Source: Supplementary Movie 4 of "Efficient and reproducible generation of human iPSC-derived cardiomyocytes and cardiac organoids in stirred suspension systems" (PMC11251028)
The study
The authors differentiate hiPSCs into cardiomyocytes in stirred suspension culture and, for comparison, in standard adherent monolayers, then examine the cells' composition, structure and function.

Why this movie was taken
It documents the monolayer format. It shows a cardiac differentiation in a 12-well plate at differentiation day 10. In the methods, hiPSCs (for monolayers, the control line WTC-Cas9; the caption does not name the line) are seeded on Geltrex, given the Wnt activator CHIR99021 (7 µM, 48 h), then the Wnt inhibitor IWR-1 (5 µM, 48 h), with insulin from day 7. No enrichment for cardiomyocytes is described in the basic protocol. The images are greyscale transmitted light, with no fluorescent marker indicated. Twelve panels are labelled A1 to C4 (rows A-C, columns 1-4), matching the wells of the plate. Scale bar 250 µm, in panel C4. No clock is printed; frame interval and duration are not stated, nor whether the wells were recorded simultaneously.

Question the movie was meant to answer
What do the cultures look like in each well at day 10, is there any movement, and how do the wells compare?

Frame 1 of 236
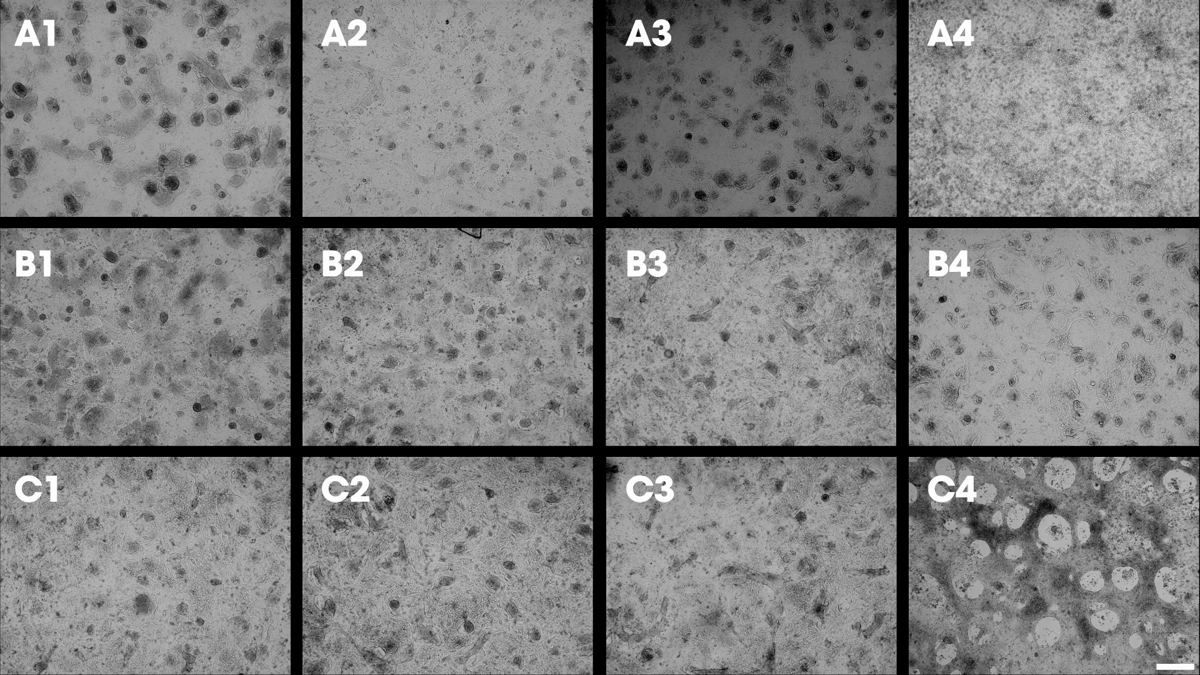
These wells hold hiPSC descendants ten days into a two-step Wnt protocol. CHIR99021 blocks GSK3, so β-catenin accumulates and pushes pluripotent cells toward mesoderm; IWR-1 then lowers Wnt signalling, which favours cardiac progenitors. In other hiPSC cultures, the resulting cardiomyocytes often beat by about this stage: they depolarise spontaneously, calcium release drives their sarcomeres, and gap junctions spread the beat to neighbours. The movie tests whether any well moves this way, and how evenly twelve wells given the same protocol respond.

The cells have already organised themselves differently from well to well. In A1 and A3 they form compact, light-blocking clumps scattered over a thinner background, while A4 has a fine-grained, fairly even layer with few such clumps. B3 and several row C wells combine small clumps with elongated or branched strands, and C4 has a dense sheet interrupted by rounded thin or cell-free openings. Such divergence probably reflects local differences in seeding density, survival, detachment and Wnt dose per cell. Contrast here comes mainly from thickness and refraction, so clumps could be cardiomyocytes, other lineages or dying cells. A single frame cannot show beating; rhythmic, repeated shortening would be the evidence for functional cardiomyocytes.

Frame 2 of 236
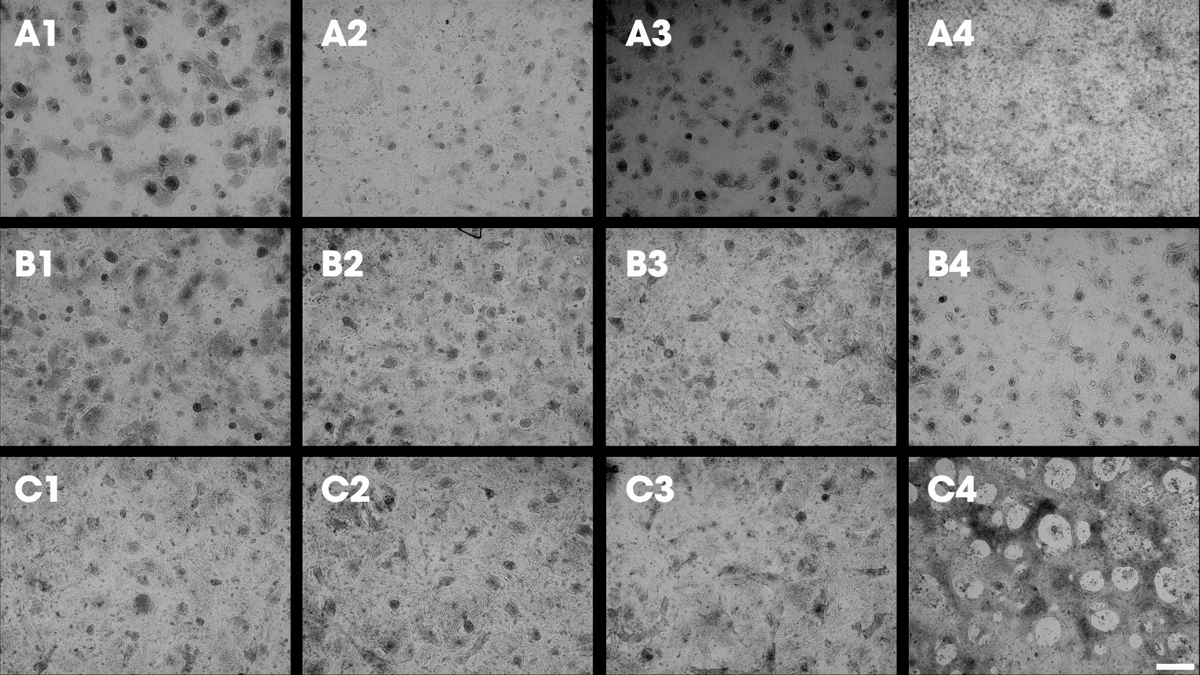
The cells show nothing new in any well across this step, because the second frame repeats the first. In C4, where the image carries most contrast, not even the finest grain of the sheet changes, which living tissue imaged twice would not allow. In B3 and C3 the clumps, the branched strands and the thinner layer around them are equally unchanged.

The stillness therefore says nothing about function. It is neither a pause between beats nor evidence for non-contractile lineages, since no new moment of the culture has been shown. Cardiomyocytes would have to reveal themselves in later, genuinely new frames: as local shortening, or as thickening that blocks more light, followed by release when calcium is pumped back into the sarcoplasmic reticulum or out of the cell. The differences between wells remain differences in tissue organisation only.

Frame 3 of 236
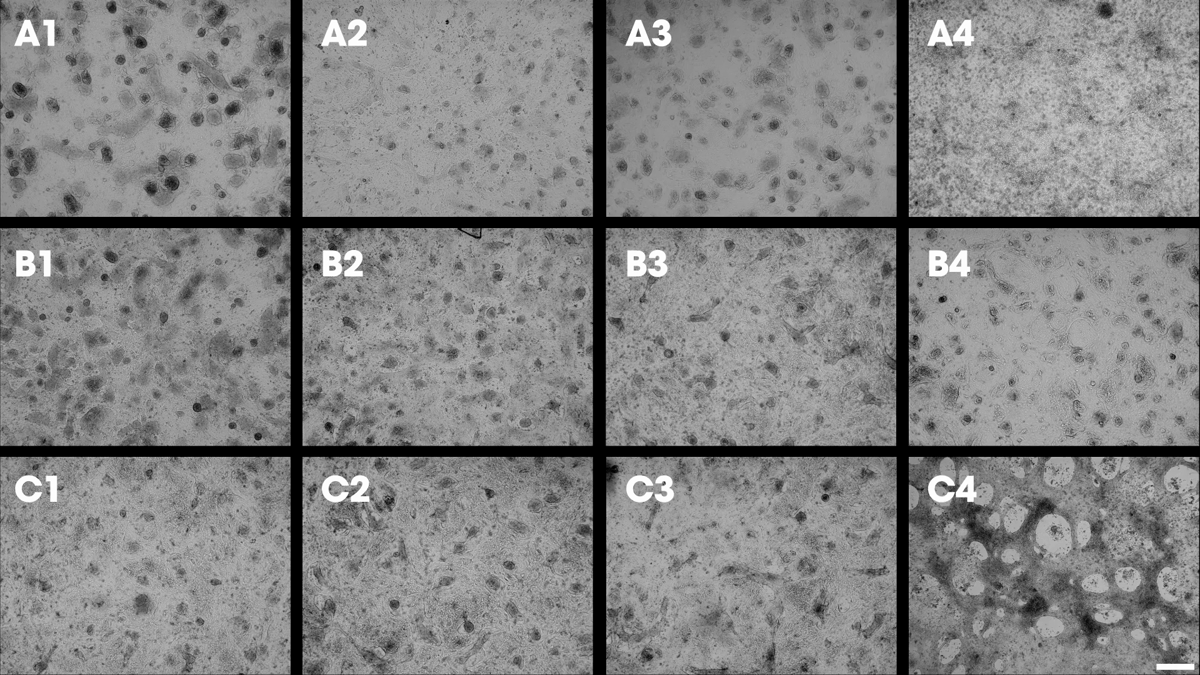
The sheet in C4 has deformed in one step, the first clear sign of active tissue shortening in the plate. Its cells pull the rims of the openings unevenly: the large central opening widens slightly in both directions, the round opening near the bottom flattens from about 195 to 135 µm in height, and those near one edge shift by tens of micrometres. The bands and knots between openings darken, as expected if tissue thickens while it shortens. Such uneven displacement argues against simple stage drift.

The likely cause is a cardiomyocyte contraction: an action potential triggers calcium release, myosin pulls on actin, and cell junctions carry the force across the connected sheet. One step cannot show rhythm or whether this is the start or middle of a beat; sudden detachment remains possible until the openings return to shape.

Elsewhere, a few small spots in C2 and C3, and fainter ones in B1 and B3, darken in the same step while their surroundings stay put. They could be clumps thickening as they twitch, but one step cannot show that. In A3 the whole field brightens while the clumps stay put, so illumination or exposure changed there, not the cells.

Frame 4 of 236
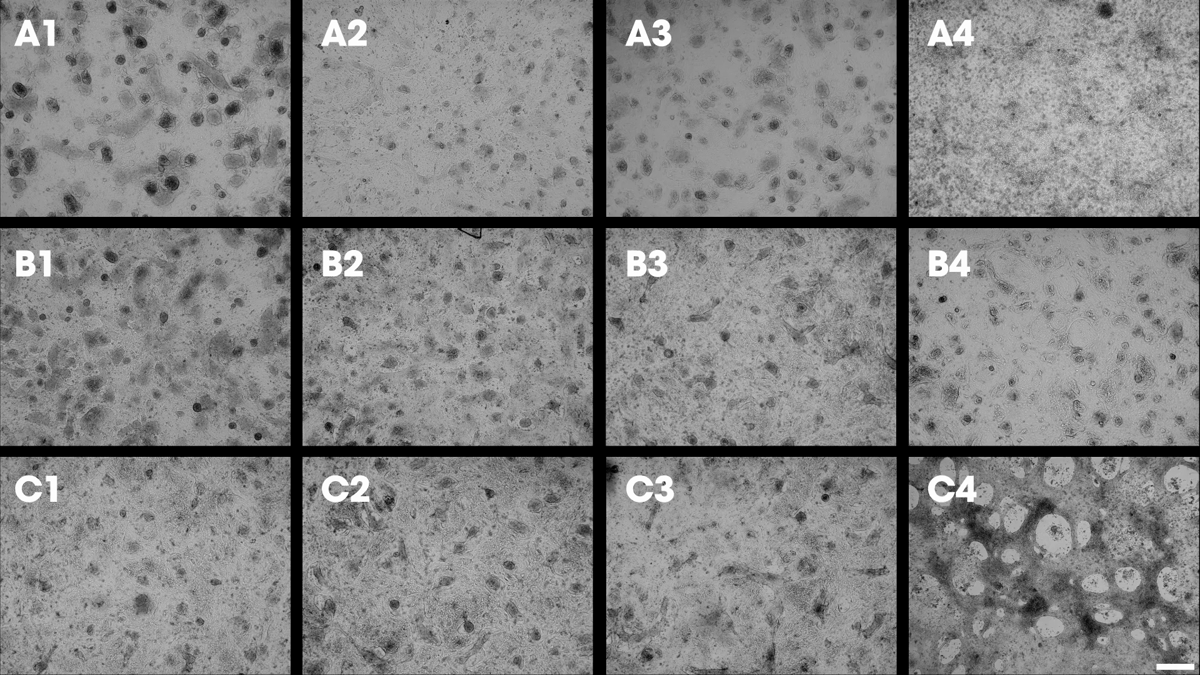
The C4 sheet shows no new state here, because this frame repeats the one before. The flattened lower openings and the dark bands and knots between them are identical down to the finest grain, so the tissue has not been caught holding its contraction.

The repeat means the hold cannot be used as evidence. Cardiomyocytes can stay near peak shortening while calcium keeps myosin cycling on actin, but a detachment that has settled, or tissue already relaxing, would look the same until the next new frame. Return of the openings to their earlier shape, and then repetition, would separate a beat from a tear.

The spots that darkened in C2 and C3 are likewise unchanged and can be judged only when the wells are next sampled. C4 remains the well with the strongest evidence of movement.

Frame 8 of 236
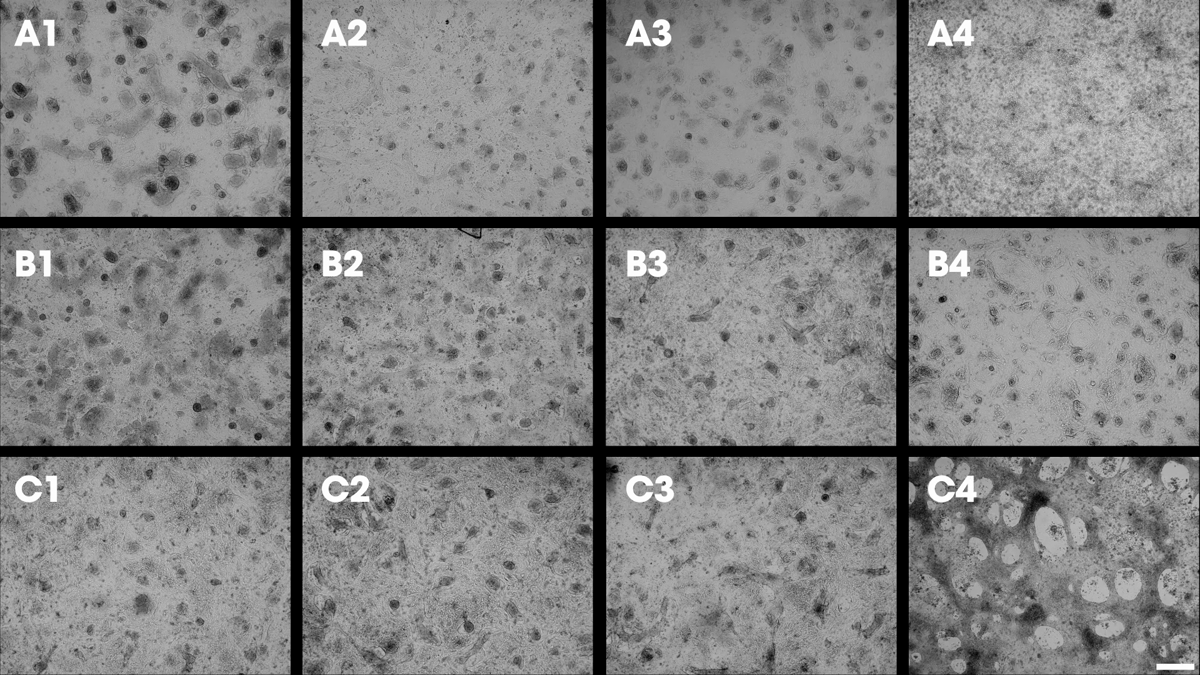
The C4 sheet releases its contraction unevenly. The large central opening lengthens strongly and tilts, and the dense band to its left fades, while the flattened openings near the bottom regain height only slowly and a patch of tissue at the bottom left darkens. This fits calcium being pumped back into the sarcoplasmic reticulum and out of the cells around the central opening, so myosin there releases actin while tissue farther down still pulls and stretches it. Recovery makes a one-off detachment less likely, but one cycle does not establish rhythm.

A4 now starts to move as well. Its fine-grained layer is still until about frame 6, then cells along its right edge shift in the last new frame, by only a micrometre or two. In B1, B3, C2 and C3, scattered clumps darken within a few frames while their neighbours do not, as expected if small groups of cells shorten and thicken on their own. These movements are far smaller than the tens of micrometres in C4. A2 and B4 stay still.

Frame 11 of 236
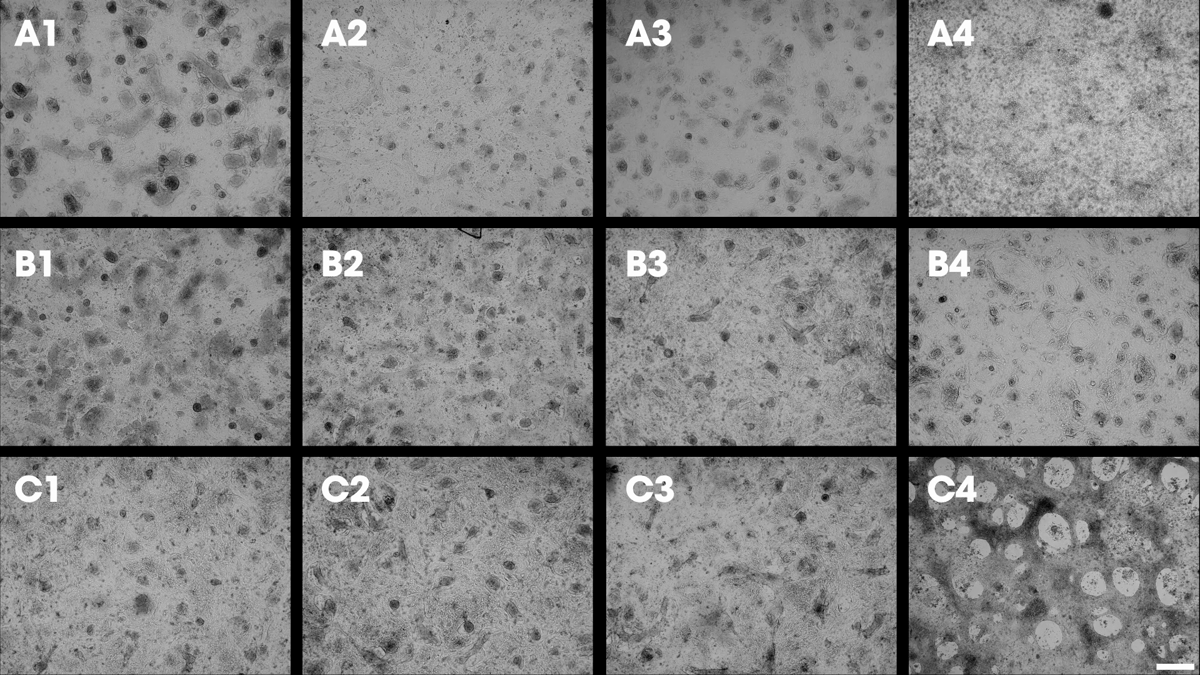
The C4 tissue around the central opening begins another contraction while the tissue below finishes relaxing. The stretched opening shortens and becomes rounder, and the band to its left darkens, probably because cells thicken as they shorten there. Meanwhile the lowest openings regain height and the bottom-left patch fades, so cells that were pulling late have let go. Elastic recoil could contribute to the rounding, but the darkening beside it favours active shortening. Partial return of shape further weakens one-off detachment.

A wave of contraction crosses the fine-grained layer in A4. Movement that began at the right edge reaches the middle of the field by frame 9 and spreads on toward the left by frame 11, and spots behind the front darken. A moving front fits an action potential passing through gap junctions from cell to cell, each stretch shortening as it is excited; drift would shift the whole field together. The displacement is only a micrometre or two, so this layer is weak, stiffly anchored or thin.

Small clumps in C2, C3, A1 and B2 also darken separately. A2, A3 and B4 stay still.

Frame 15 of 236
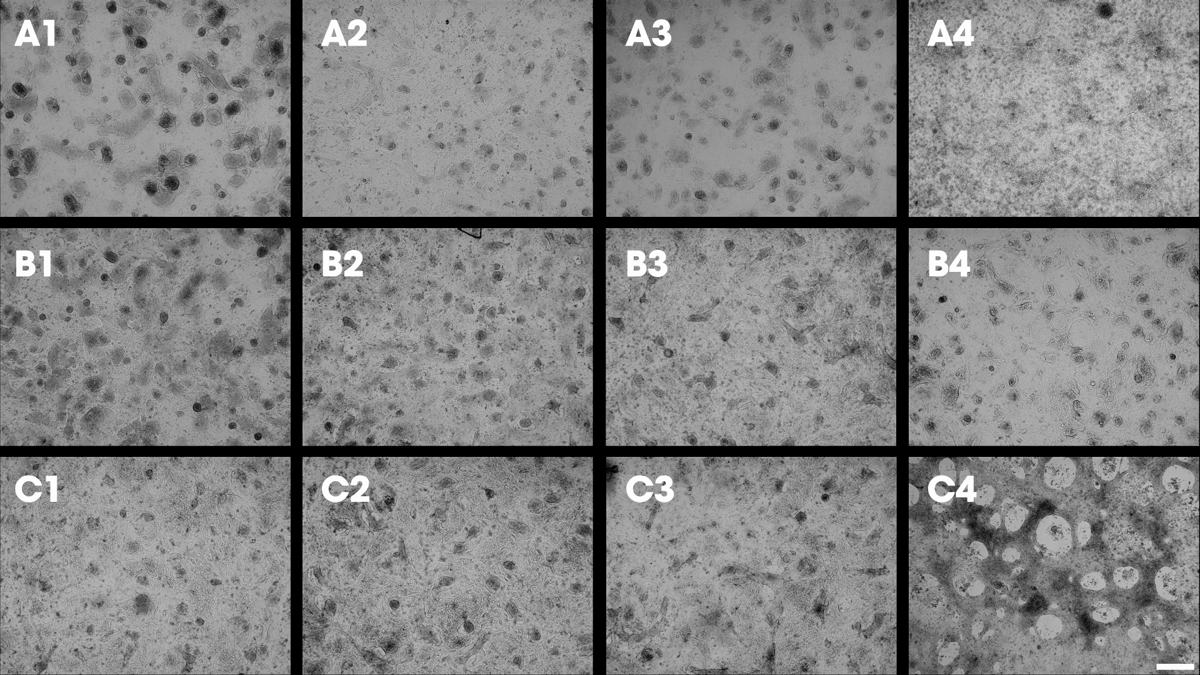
The C4 contraction that began around the central opening now spreads into the lower tissue. The openings to the lower right flatten by frame 13, those nearer the bottom follow, and the knots between them darken as they thicken, while the central opening stays round beside dense tissue. The deformation resembles the one in frame 3, about a dozen frames earlier, so frame 3 was probably also the later phase of a beat. Apparent stillness at the start and end is repeated video frames; the shortening itself takes at least two steps.

Firing that reaches regions in sequence, with calcium keeping myosin engaged, fits coupled cardiomyocytes. Repetition makes one-off detachment unlikely, but two contractions cannot establish regularity.

The wave in A4 reaches the left edge by about frame 13, so excitation crosses this field of about 2 mm in roughly five frames. Spots across the layer have darkened and stay dark, as expected of tissue held short. Clumps in B3 and C2 darken locally and out of step with C4, which suggests small, separately paced groups of contractile cells.

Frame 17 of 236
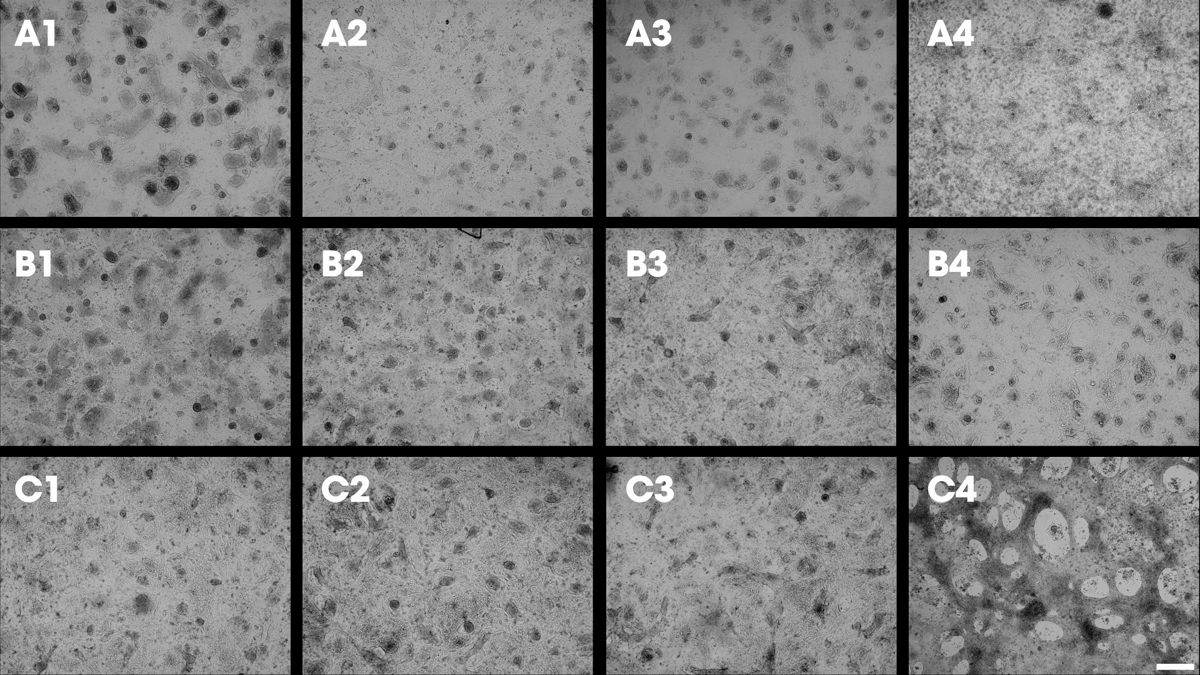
The C4 sheet starts to release its second contraction, from the central opening outward. That opening lengthens in both steps, more in the second, becoming taller and narrower; the openings to its lower right grow taller, and the dense tissue to its upper left thins. The lowest openings do not recover yet: they stay flat or flatten a little more, so cells near the bottom are still pulling while those above let go. The same elongation and fading followed the first contraction.

Calcium removal probably frees actin from myosin in the early region, and continued pull from below helps stretch it. A passive tear would not restore similar shapes twice, so cardiomyocyte beating is now the best explanation, though regularity is untested.

The A4 layer stays shortened, its darkened spots unchanged in place, so its contraction outlasts the one around the C4 opening. More clumps in B3, C2 and C3 darken, each in a different place, while clumps that darkened earlier nearby remain dark. Those groups are not following the C4 beat.

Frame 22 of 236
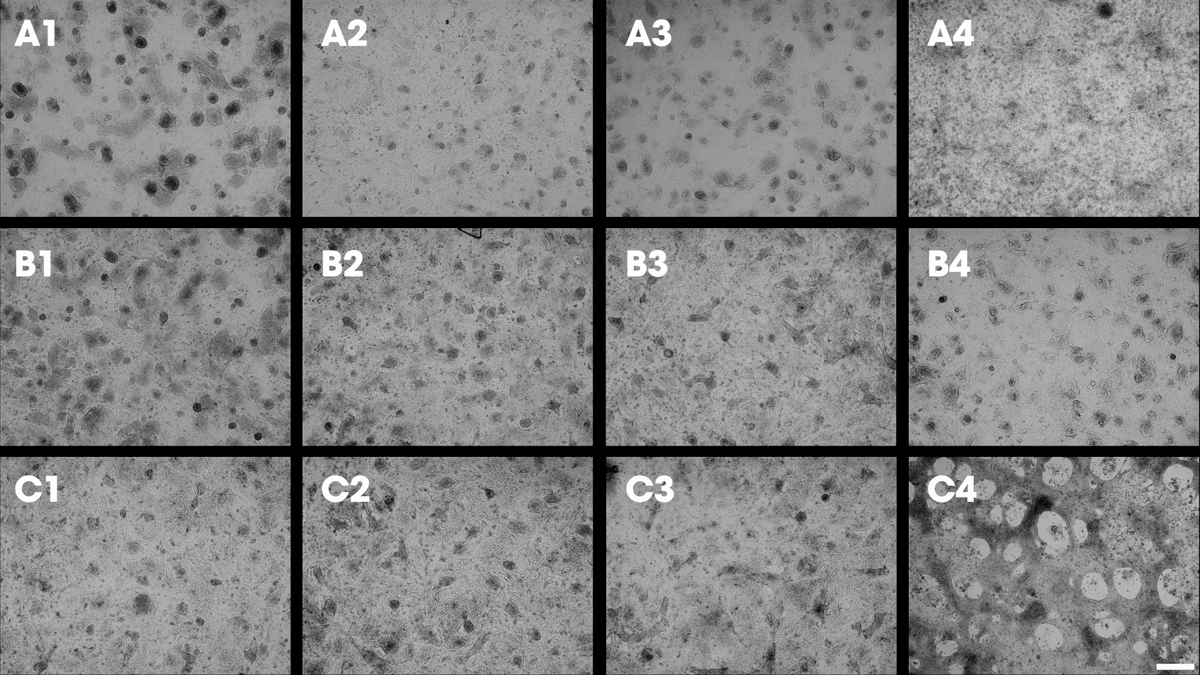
The C4 sheet completes one regional release and opens the next beat, so its regions are never all at rest together. The lowest openings lose their flattened shape around mid-interval and the knots beside them fade, as late-contracting cells clear calcium and relax. The central opening stays tall and tilted until the last two steps, then shortens and becomes rounder while the tissue to its left darkens, the same combination seen at frame 11.

The rounding is therefore better explained by cells around the opening starting to shorten again than by recoil toward rest, although recoil may add to it. The same state at frames 11 and 22 agrees with a cycle of about a dozen frames.

The A4 layer begins to relax slowly, shifting back with no sharp front. Its release is more gradual than its onset, as expected when calcium is pumped out over a longer time than it is released. Scattered clumps in C2, C3 and B3 continue to darken one after another, out of step with each other and with C4.

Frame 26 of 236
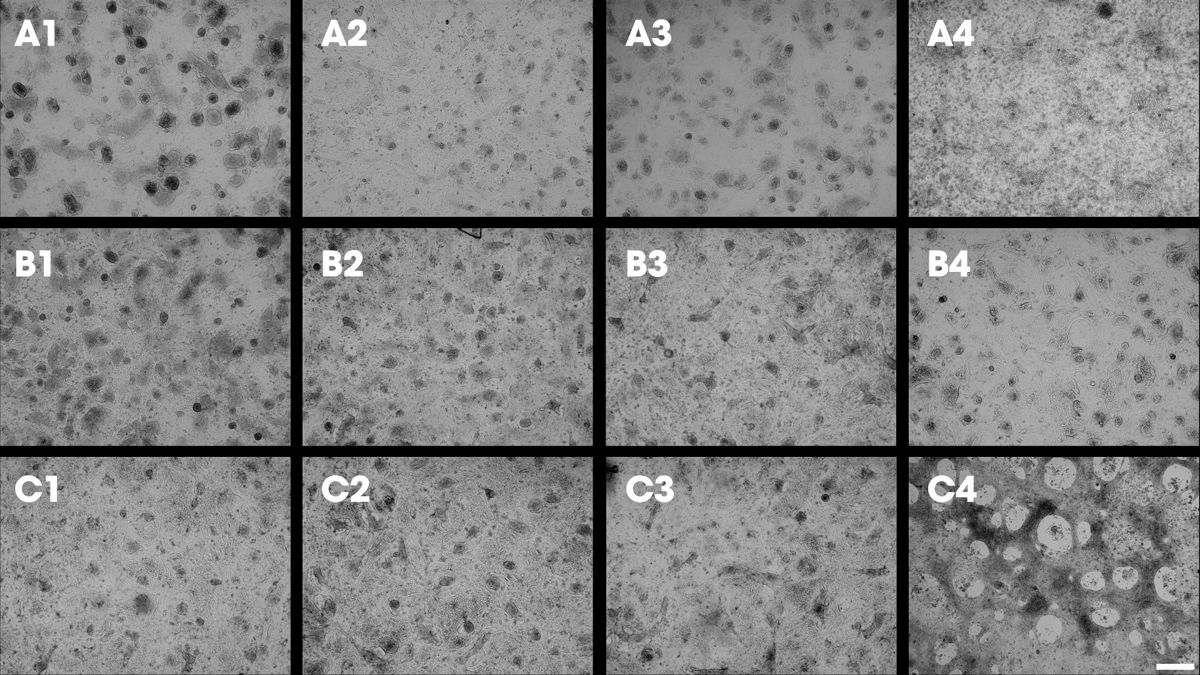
The C4 sheet contracts a third time, and its timing now supports a rhythm: comparable states recur about twelve to thirteen frames apart. The tissue to the left of the central opening darkens and broadens as it thickens, the opening becomes fully round, and the openings to the lower right then flatten. The lowest opening is still round at frame 26, so shortening has not reached it yet. The first and last steps are repeated video frames, so no true pause is shown.

Regular firing fits cardiomyocytes that depolarise spontaneously, with calcium release and junctional force transmission engaging the sheet region by region. The tissue around and above the central opening has shortened first in each beat; this could lie nearer the pacemaker site, or simply develop force sooner.

The A4 layer keeps relaxing and does not contract with C4, so its rhythm is separate and slower. Single clumps in C2, B3, B1 and C3 darken and others fade. Beating is thus strong and sheet-wide in C4, weak in A4, and apparently local elsewhere, while A2, A3 and B4 stay still.

